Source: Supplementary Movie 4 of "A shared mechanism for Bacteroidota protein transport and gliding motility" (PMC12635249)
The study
The authors work with the gliding bacterium Flavobacterium johnsoniae, changing cysteine residues in proteins of its gliding and Type 9 secretion machinery and testing what this does to secretion, gliding and the motion of SprB, the cell-surface adhesin used for gliding.

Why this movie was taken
It follows a single SprB molecule in a porG C225S,C227S mutant, in which both cysteines in the periplasmic tail of the outer membrane protein PorG are replaced by serine. SprB carries a HaloTag labelled with the far-red dye JFX650, sparsely enough to see single molecules. Cells are immobilised on an agarose pad. The single panel shows the raw epifluorescence image in grey (bright = dye); the cell outline is not drawn. The overlaid line is the super-resolution fit of one molecule's position, growing as the movie runs and coloured by time (bar at right, numbers not legible; the line begins blue). Other bright spots are not identified. Recorded with continuous exposure at 33 frames per second; playback in real time; no clock. Scale bar 1 µm.

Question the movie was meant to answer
What path does a single SprB adhesin follow in a cell whose PorG lacks both tail cysteines?

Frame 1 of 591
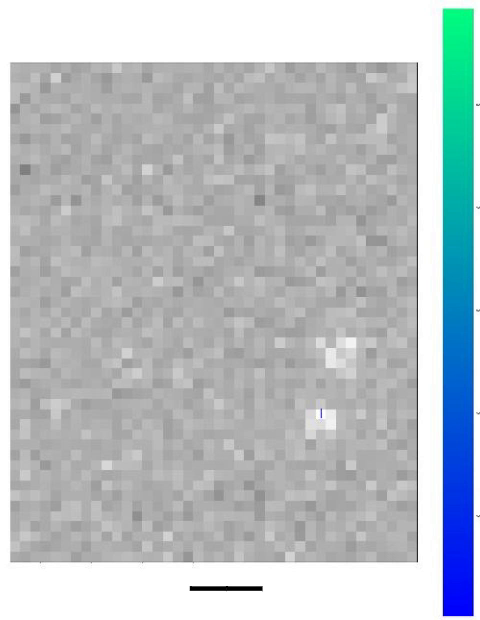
Flavobacterium johnsoniae glides by carrying adhesins, chiefly the very large protein SprB, along its surface. In work on wild-type cells, SprB follows a closed, helical path running the length of the rod. Proton-powered GldL-GldM motors in the inner membrane are thought to drive it, reaching across the periplasm to push carriers under the outer membrane. The same motors energise Type 9 secretion, which delivers SprB to the surface. PorG sits in the outer membrane and, in related bacteria, associates with the periplasmic ring of GldK and GldN. Its tail cysteines could form a disulfide link with that ring, so replacing both with serine asks whether SprB still travels normally without them.

At the start, one SprB molecule has been located by its JFX650 spot and its track is a single step of roughly 0.1 µm. That is too short to separate driven transport from localisation error or free wandering. A second spot, just under 1 µm away, may be another labelled SprB, but it is not identified. The cell body is unlabelled, so its long axis is unknown until the path reveals it. A detected molecule does not yet show that SprB is on the surface; sustained directed movement would be the telling sign.

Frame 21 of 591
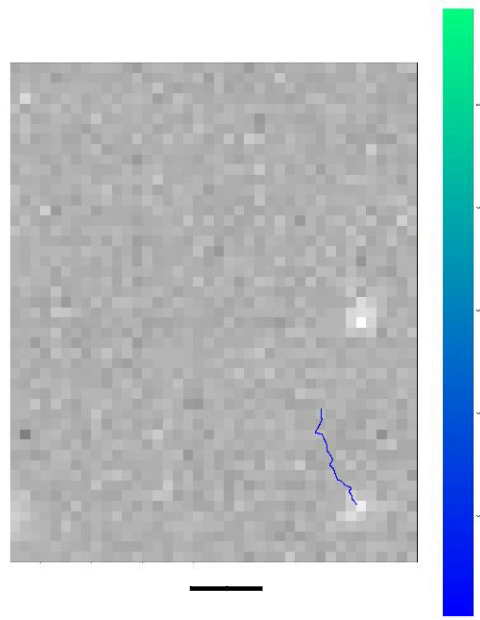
The tracked SprB is now being carried along the cell rather than wandering. In about 0.6 s it gains roughly 1.2 µm in one main direction, about 2 µm/s, with no sustained reversal. That matches the 2.1 ± 0.6 µm/s reported for SprB on normal-length cells (PMC9870892). Free diffusion would rarely give such steady progress, and the small zigzags are probably mostly localisation error.

The second spot, possibly another SprB, moves about 0.6 µm the opposite way, more unevenly. Whole-cell drift therefore cannot explain both movements. If both are on the same cell, they fit adhesins on opposing strands of a looped track, though the loop itself is not yet visible.

The directed run supports a molecule that has reached the surface and coupled to a carrier, presumably pushed by GldL-GldM motors. Thus PorG's tail cysteines are not strictly required for fast SprB transport, at least for this molecule. The slanted run may follow a helical path, but without an outline the cell axis remains uncertain.

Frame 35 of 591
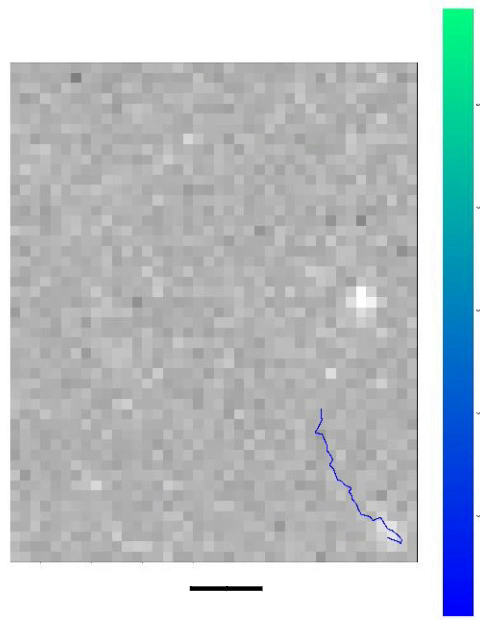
The SprB molecule keeps its fast, directed travel and then turns back sharply, perhaps because it has reached a cell pole. It covers a further 0.8 µm or so in about 0.3 s, near 2.5 µm/s, so the drive has not weakened. In the last few frames it doubles back about 0.2 µm, close beside its incoming path.

In wild-type cells, SprB rounds the pole and returns along the other strand of its closed track, and this hairpin would fit the start of such a turn. The retreat is still short, though, so a brief local reversal or localisation error could also explain it. A sustained return on a separate path would favour a pole turn.

The unidentified second spot advances only about 0.2 µm in the same 0.4 s. If it is SprB on this cell, the two molecules are moving at different speeds, perhaps because that one is weakly coupled to its carrier or held back by contact with the agarose.

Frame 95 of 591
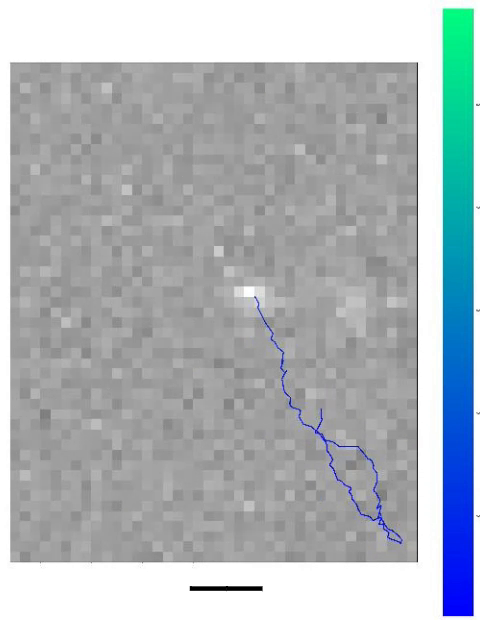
The SprB molecule has turned round one end of its route and is being carried back along the cell, so the earlier hairpin now looks like a pole turn rather than a brief reversal. It covers about 4 µm of path in 1.8 s, averaging 2.2 µm/s, slower just after the turn. Motor drive therefore appears to persist through the turn without the PorG tail cysteines.

The return strand bows up to roughly 0.5 µm from the outgoing one and crosses it twice, about 1.4 µm apart. Two strands winding on opposite faces of a thin rod would overlap this way in projection, as in the wild-type helical loop. The molecule then passes its starting point into new territory, revealing at least 4 µm of the cell's length.

The second spot stays nearly in place and dims, through bleaching or defocus. It lies over 1 µm from this newly revealed axis, so the earlier opposing-strand reading is unlikely unless the cell bends; it probably belongs elsewhere.

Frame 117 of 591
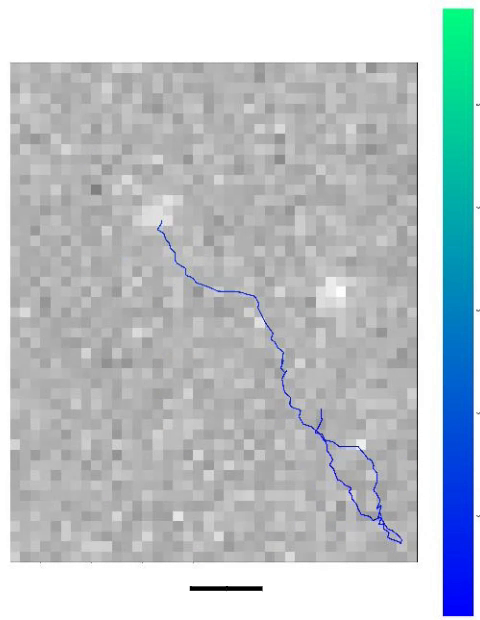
The SprB molecule is still being driven away from the turn, covering about 1.9 µm of path in 0.67 s, or 2.8 µm/s, with no sustained reversal. This is slightly faster than its earlier average, though fitting error can inflate path length. It first swings sideways for about 0.5 µm, then curves back to run lengthwise.

Together with the steeper run before it, this swing makes the route weave from side to side about the inferred cell axis. A helical track on a rod would project this way, as SprB alternates between near and far faces. A bent cell could add to the curve, so the shape alone does not prove a helix.

The route now spans about 5.6 µm with no turn at the far end, suggesting that losing PorG's tail cysteines leaves this long track usable.

The second spot brightens and shifts about 0.3 µm, so its earlier dimming was defocus or fluctuation rather than permanent bleaching.

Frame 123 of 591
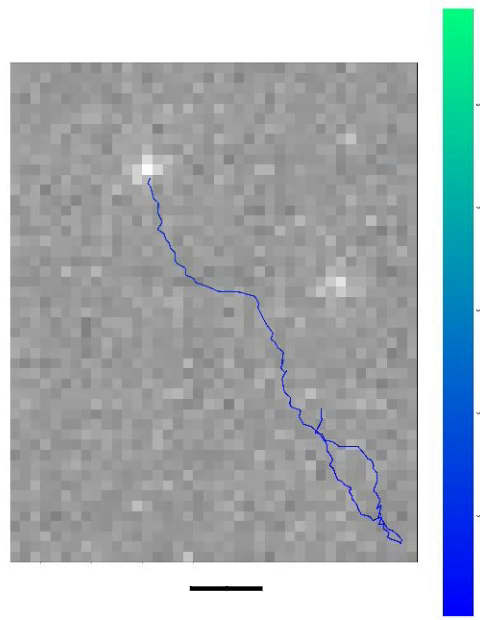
The SprB adhesin is still being driven steadily toward the far end of the cell, with no pause or turn. It moves about 0.6 µm in 0.18 s, roughly 3.4 µm/s. This is the upper end of its range so far, but over so few frames localisation error could account for the difference. Each step goes broadly the same way, so the drive looks continuous.

A GldL-GldM motor is only tens of nanometres across. In other work, labelled GldL forms many foci along the cell, some static and others moving only short distances (PMC8986121). An unbroken run this long therefore probably means the carrier is passed along a line of motors. Such handover evidently does not need PorG's tail cysteines here.

The run is slightly oblique: SprB drifts about 0.2 µm across the cell while gaining 0.55 µm along the inferred axis, going back toward the side it left in its last swing. This gentle return fits a winding path, though it is too short to test one. The route now spans about 6 µm, plausible for one long F. johnsoniae cell, and the second pole is still not evident. The second spot moves little, so the adhesin's advance is not shared drift.

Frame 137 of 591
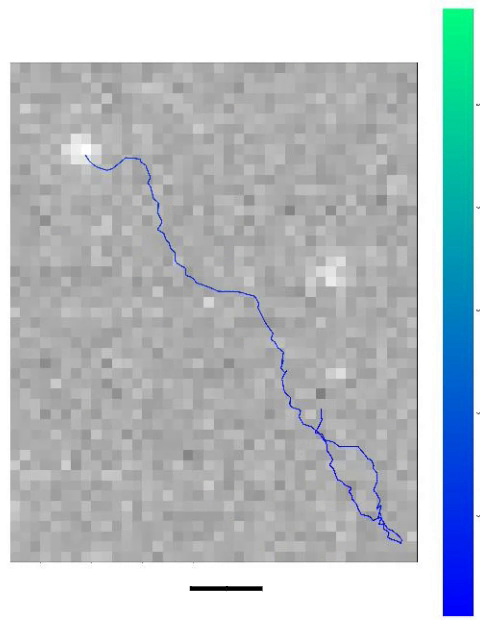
The SprB molecule swings across the cell again while still advancing, which strengthens the case for a helical path. It covers about 1.2 µm in 0.42 s, near 2.9 µm/s, gaining roughly 0.8 µm along the inferred axis and 0.5 µm to the side before curving lengthwise again.

This swing goes the same way as the previous one and comes about 2.3 µm further on, and the stretch between them drifts gently the other way. A helix seen from one side gives this alternation as the adhesin passes between near and far faces. A single bend in the cell would not readily repeat it, though a sinuous cell could.

The molecule's fluorescence fades during the crossing and then recovers, perhaps because it leaves the focal plane, though dye flicker is possible; the fitted position is less certain there. The route now spans nearly 7 µm, with no return from a second pole yet, and the motor drive still seems unimpaired without the PorG tail cysteines.

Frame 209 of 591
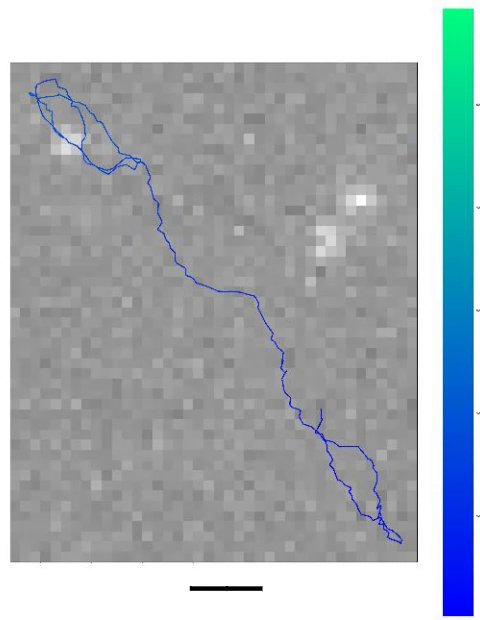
The SprB molecule has reached the far end of its route, presumably the second pole, and rounds it, so its motor drive carries it through turns at both ends. The two ends lie about 8 µm apart, long for one cell but plausible. It covers about 6.4 µm in 2.2 s, near 2.9 µm/s, without clear slowing, so losing PorG's tail cysteines has not halted this transport.

The return is not a full lap. About 1.8 µm back from the pole, SprB reverses, runs to the pole on a separate strand, then turns again and heads inward. The reversal sits where strands lie close together in projection, so the carrier may have switched to an oppositely moving strand. A local reversal of drive is also possible.

Strands up to 0.5 µm apart fit a rod's width. The latest inward run partly overlies the first approach in the opposite direction; this could be one track used both ways, or near and far faces superimposed.

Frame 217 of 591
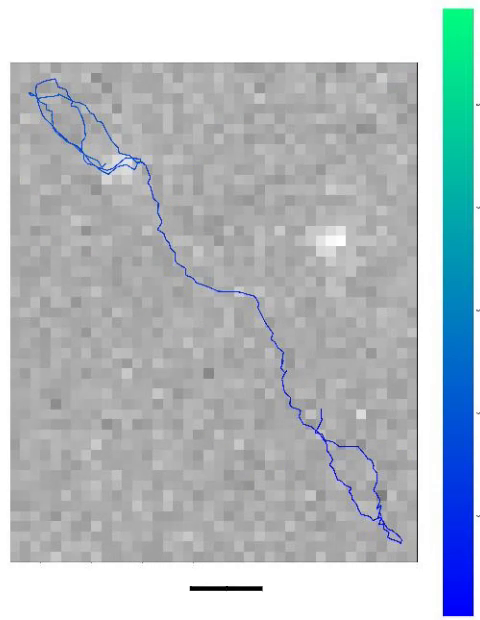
The SprB molecule keeps being driven inward from the second pole, so its latest turn there was the start of a real run and not a brief excursion. It covers roughly 0.6 to 0.7 µm in 0.24 s, near 2.7 µm/s, with no clear pause or reversal. Motor drive is therefore as fast after several turns as before them, still without PorG's tail cysteines.

SprB follows earlier strands to within about 0.1 µm, which suggests a fixed track guiding its carrier; near and far faces still cannot be told apart in this projection. It is now about 1.4 µm from the pole and entering the stretch where it reversed before. Continuing past would suggest a junction where a carrier can take either strand; a second reversal would point to a local obstacle or a change of drive there.

Its signal weakens and spreads in the last few frames, perhaps as it leaves focus, so the newest positions are less certain.

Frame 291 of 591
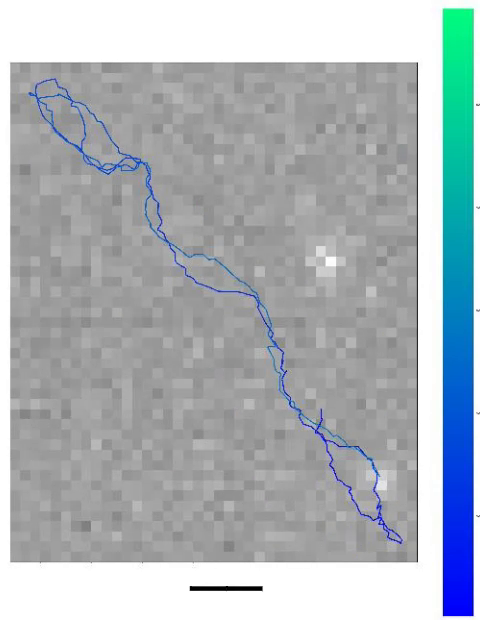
The SprB adhesin passes the place where it reversed before and is carried back almost the whole length of the cell, to about 1 µm from the first pole. It covers roughly 6 µm in 2.2 s, near 2.7 µm/s, without stalling or a sustained reversal. A fixed obstacle at the reversal site is therefore unlikely; a carrier switching between adjacent strands fits better, though a transient change of drive remains possible.

On the way back SprB diverges from its outward route by up to 0.4 µm, meeting it again after about 1.5 µm, then stays close alongside. This resembles the strand spacing near the first pole and fits two strands winding around a rod. Nearing that pole, SprB seems to approach along the strand it used to leave, so a simple one-way loop is not proven; near and far faces could overlap.

Long-range transport in both directions thus survives loss of PorG's tail cysteines in this cell.

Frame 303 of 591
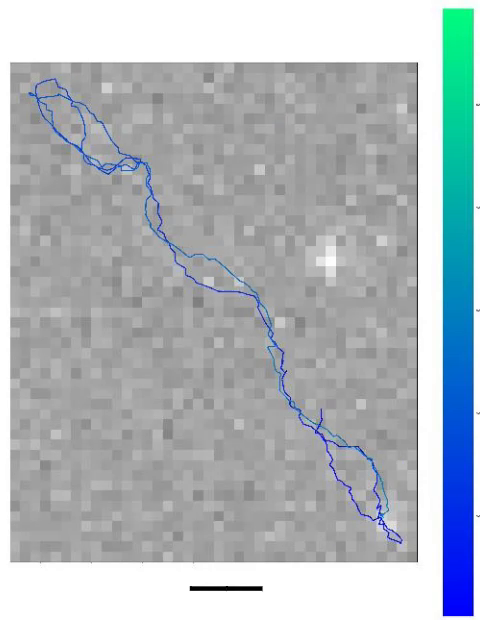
The SprB adhesin is still being carried toward the first pole, but more slowly and less evenly than on the long run back. It covers about 0.6 µm in 0.36 s, near 1.6 µm/s: it creeps at first, moves quickly in the middle, then slows again about 0.45 µm short of the pole. The drive may be weaker where the track curves round the cell end, or SprB may be moving partly along the line of sight, which shortens its apparent path. Fitting error makes the individual phases uncertain.

SprB runs opposite to its earlier departure, bowing only about 0.1 µm outside that strand before rejoining it where the strands cross. That gap is too small to tell a separate strand from one track used in both directions, so the simple one-way loop remains unproven. SprB has not yet turned; a turn there would show that the mutant PorG still permits repeated end-to-end trips.

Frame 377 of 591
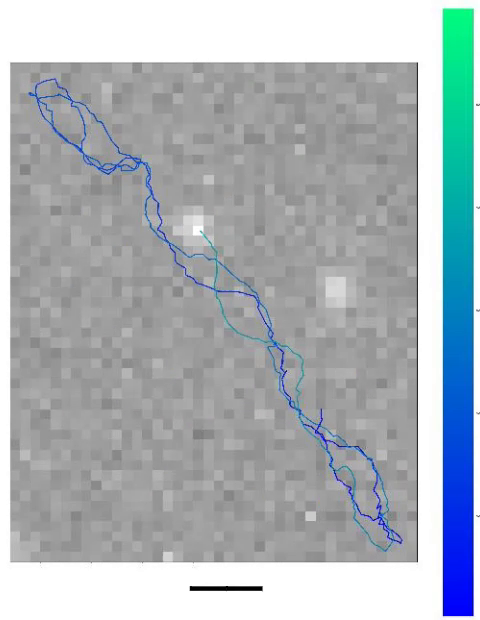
The SprB adhesin rounds the first pole again and is driven back past mid-cell, so repeated end-to-end transport continues without PorG's tail cysteines. It covers about 6.3 µm in 2.2 s, near 2.8 µm/s. The turn itself is fast, so the slowing on approach did not reflect weak drive throughout the pole.

SprB entered the pole along the strand it first left by, and leaves near the strand it first arrived on. It thus rounds the pole in the opposite apparent sense, which argues against a fixed one-way loop seen in a stationary cell.

Beyond this, SprB takes a new course, bowing about 0.3 µm to one side, crossing the older strands, swinging roughly 0.5 µm to the other and crossing back. This smooth weave supports winding around the rod, but out of step with earlier trips. The cell may have rolled, changing the projection of one helix, or SprB may have taken another strand. My earlier inference of a fixed track is therefore weaker.

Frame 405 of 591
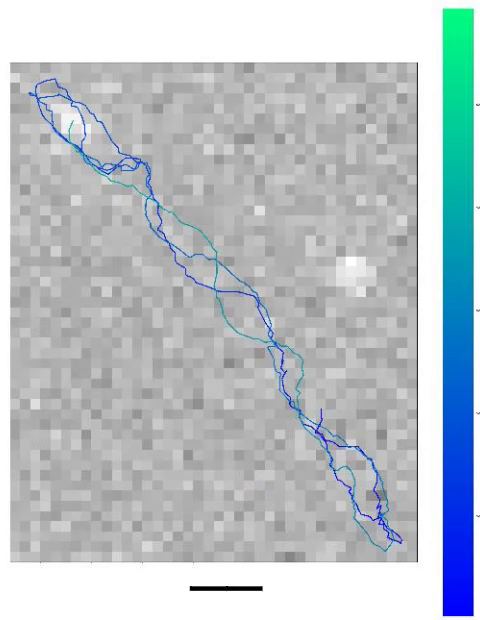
The SprB adhesin is carried toward the second pole for another trip, its drive undiminished without PorG's tail cysteines. It covers about 2.5 µm in 0.85 s, near 2.9 µm/s, with no pause or reversal, and is now about 0.7 µm short of the pole.

SprB crosses the older strands, then runs smoothly up to 0.2 to 0.3 µm outside the kinked stretch that its earlier trips shared. A bend in the cell body should have constrained this trip too, so a sinuous cell is now a weaker explanation for the weave, unless the cell shifted. A rolled cell or a different strand still fits.

SprB also passes the level of its earlier reversal without turning, further evidence against a fixed obstacle there. It then rejoins an old strand along one edge of the cell, within about 0.1 µm, before leaving it to cross between the edges. The routes therefore overlap locally without repeating in full.

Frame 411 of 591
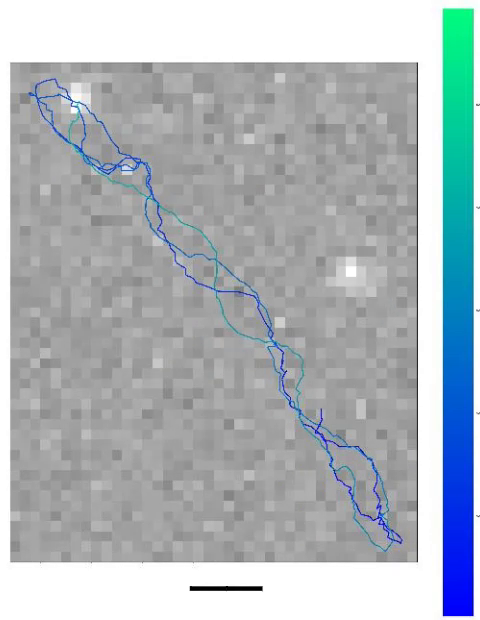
The SprB adhesin is still being carried, but it is now crossing from one edge of the cell toward the other near the second pole, and more slowly. Its track grows by only about 0.25 to 0.3 µm in 0.18 s, roughly 1.5 µm/s. About 0.2 µm of that is sideways, with little more than 0.1 µm gained along the axis. A similar slowing came just before the last turn at the first pole, so SprB may again be moving partly along the line of sight as the surface curves. Weaker drive or fitting error could also explain it over so few frames.

The crossing meets an older strand that SprB used during its earlier turns here, within about 0.1 µm, so routes seem to converge near the pole even though they differ at mid-cell. SprB is still about 0.6 µm short of the pole and has not turned. Whether it follows that strand round or leaves along the opposite edge will show how consistent polar routing is without PorG's tail cysteines.

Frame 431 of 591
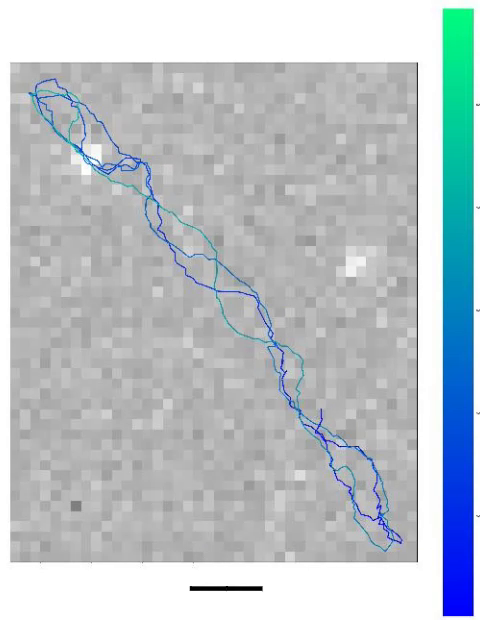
The SprB adhesin rounds the second pole again and is carried back inward, so the slowing before this turn did not mean its drive was failing. It finishes crossing the cell, sweeps to the pole at about 3 µm/s, advances little for around 0.1 s at the tip, then runs about 1.1 µm inward in 0.3 s, near 3.5 µm/s. The lull may be motion along the line of sight as SprB passes over the rounded end. Speed therefore stays high without PorG's tail cysteines.

SprB leaves along the same edge it followed in before crossing over, and within about 0.1 µm of older strands. Its way out thus meets its way in, about 1 µm from the pole. A winding track could do this with the two strands on opposite faces, but one shared track is not excluded. Polar routes still repeat more closely than those at mid-cell, which suggests guidance near the pole; the rounded end could also simply confine them.

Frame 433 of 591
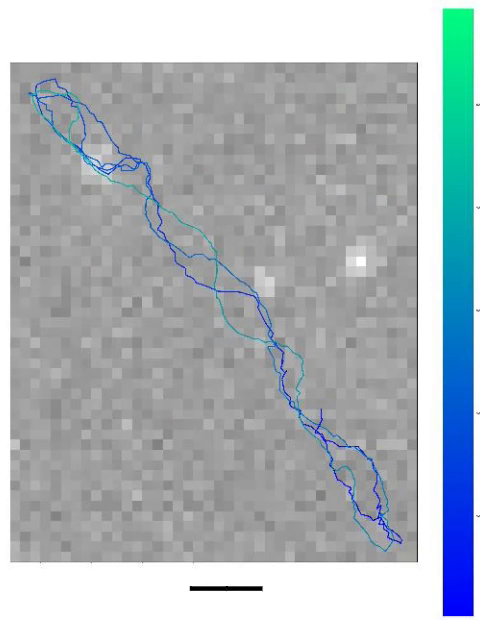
The SprB adhesin is probably still being carried inward from the second pole, though 0.06 s is too short to judge its speed well. Its spot shifts by roughly 0.2 µm, to about 1.3 µm from the pole, consistent with the recent 3 µm/s.

Its signal dips in the last frame, but by no more than in many single frames before. Dye flicker or noise is therefore enough to explain it, and it says little about whether SprB has left the focal plane.

A faint spot appears in that same frame beside the mid-cell track, nearly 3 µm away. It cannot be the tracked molecule, which is still visible and would have had to move at about 90 µm/s. Similar brief spots have appeared well away from the track, so stray dye passing through focus is at least as likely as another labelled SprB on this cell.

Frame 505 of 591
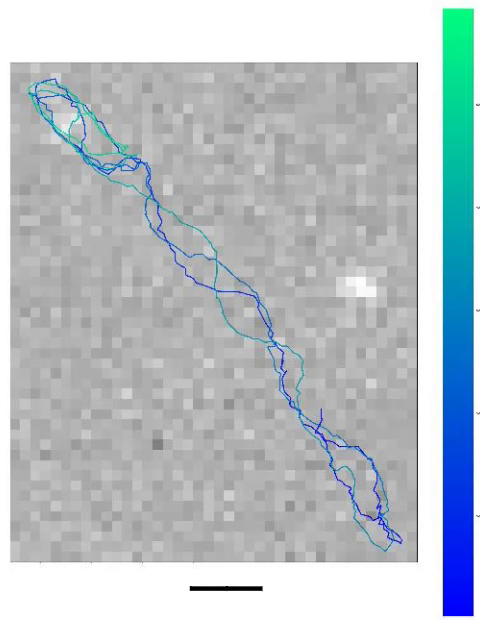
The SprB adhesin stops making end-to-end trips and circulates in a short loop at the second pole, with its drive still working. It continues inward to about 1.6 µm from the pole, turns back along the opposite edge and rounds the tip. It then runs inward again along the first edge, crosses over, turns near the same level and heads poleward. It covers roughly 5 µm in 2.2 s, averaging about 2.4 µm/s and slowest near the inner turns.

Both inner turns lie within about 0.3 µm of the earlier reversal. I was too quick to discount that site: SprB sometimes passes it, so it is no absolute barrier, but it looks like a junction where converging strands let the carrier switch to one running the other way. A local defect in the track could do the same. In other work wild-type SprB also makes mid-cell U-turns, put down to a shift between rails, but only about 0.07 times per minute (PMC9870892). Three turns short of this pole within 15 s is far more frequent, so the PorG change may promote switching, though one molecule cannot show that.

The faint mid-cell spot does not persist, leaving it uninterpretable.

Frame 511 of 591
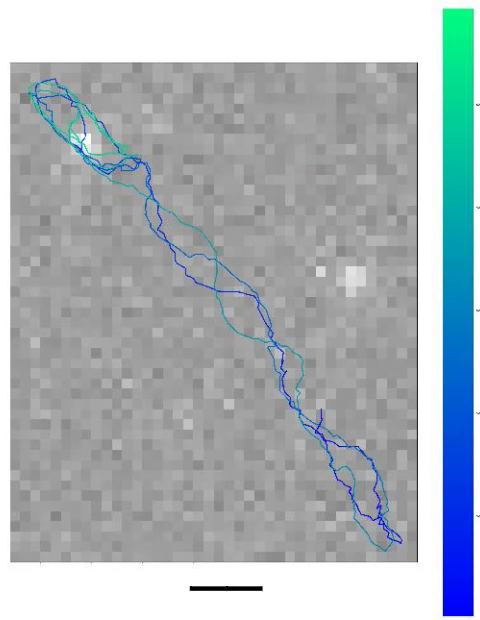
The SprB adhesin is no longer heading for the second pole. It has turned about 0.6 to 0.7 µm short of the tip, finishing a crossing to the other edge of the cell, and now heads inward again. Its spot moves roughly 0.35 µm away from the pole in 0.18 s, near 2 µm/s, to about 1 µm from the tip. Progress is steady within fitting error, so the reversal involves no visible stall and the drive seems to continue through it.

The crossing lies close to older cross-strands, so SprB may again be passing between converging strands. This turn is well poleward of the earlier reversals, so if it holds, my single-junction picture is too simple: SprB may be able to switch at several places near this pole, or its drive may be reversing locally. One molecule cannot tie either to loss of PorG's tail cysteines.

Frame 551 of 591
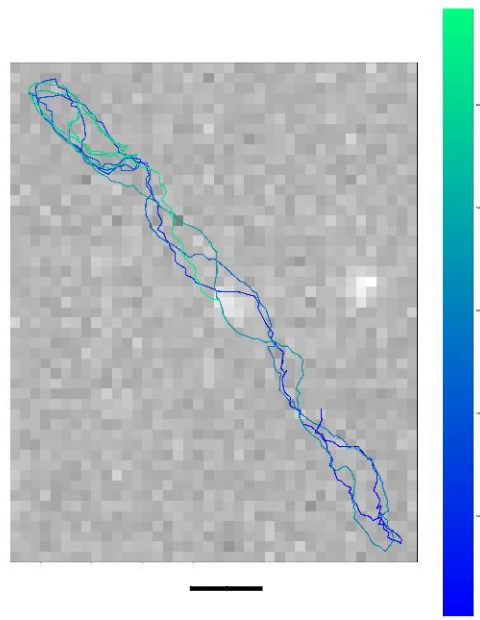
The SprB adhesin leaves its short loop at the second pole and is driven back along the cell to about mid-length, so the small circuit was not a trap. Its last turn near the tip held: SprB covers roughly 3 µm in 1.2 s, about 2.6 µm/s, without reversing, and passes the level of its earlier inner turns. Similar machinery evidently can either switch a carrier there or let it through, perhaps depending on which strand it occupies. Drive remains strong without PorG's tail cysteines.

Beyond that level, SprB takes another new course, running up to 0.2 µm outside the older strands, then crossing to the opposite side and meeting two of them at mid-cell. The weave still fits winding round a rod, but its phase differs again, so the cell may have rolled or SprB may have several strands available. Its spot dims for about 0.25 s midway through this run, on the new course, and then recovers, so its speed there is uncertain; defocus or dye flicker could explain this.

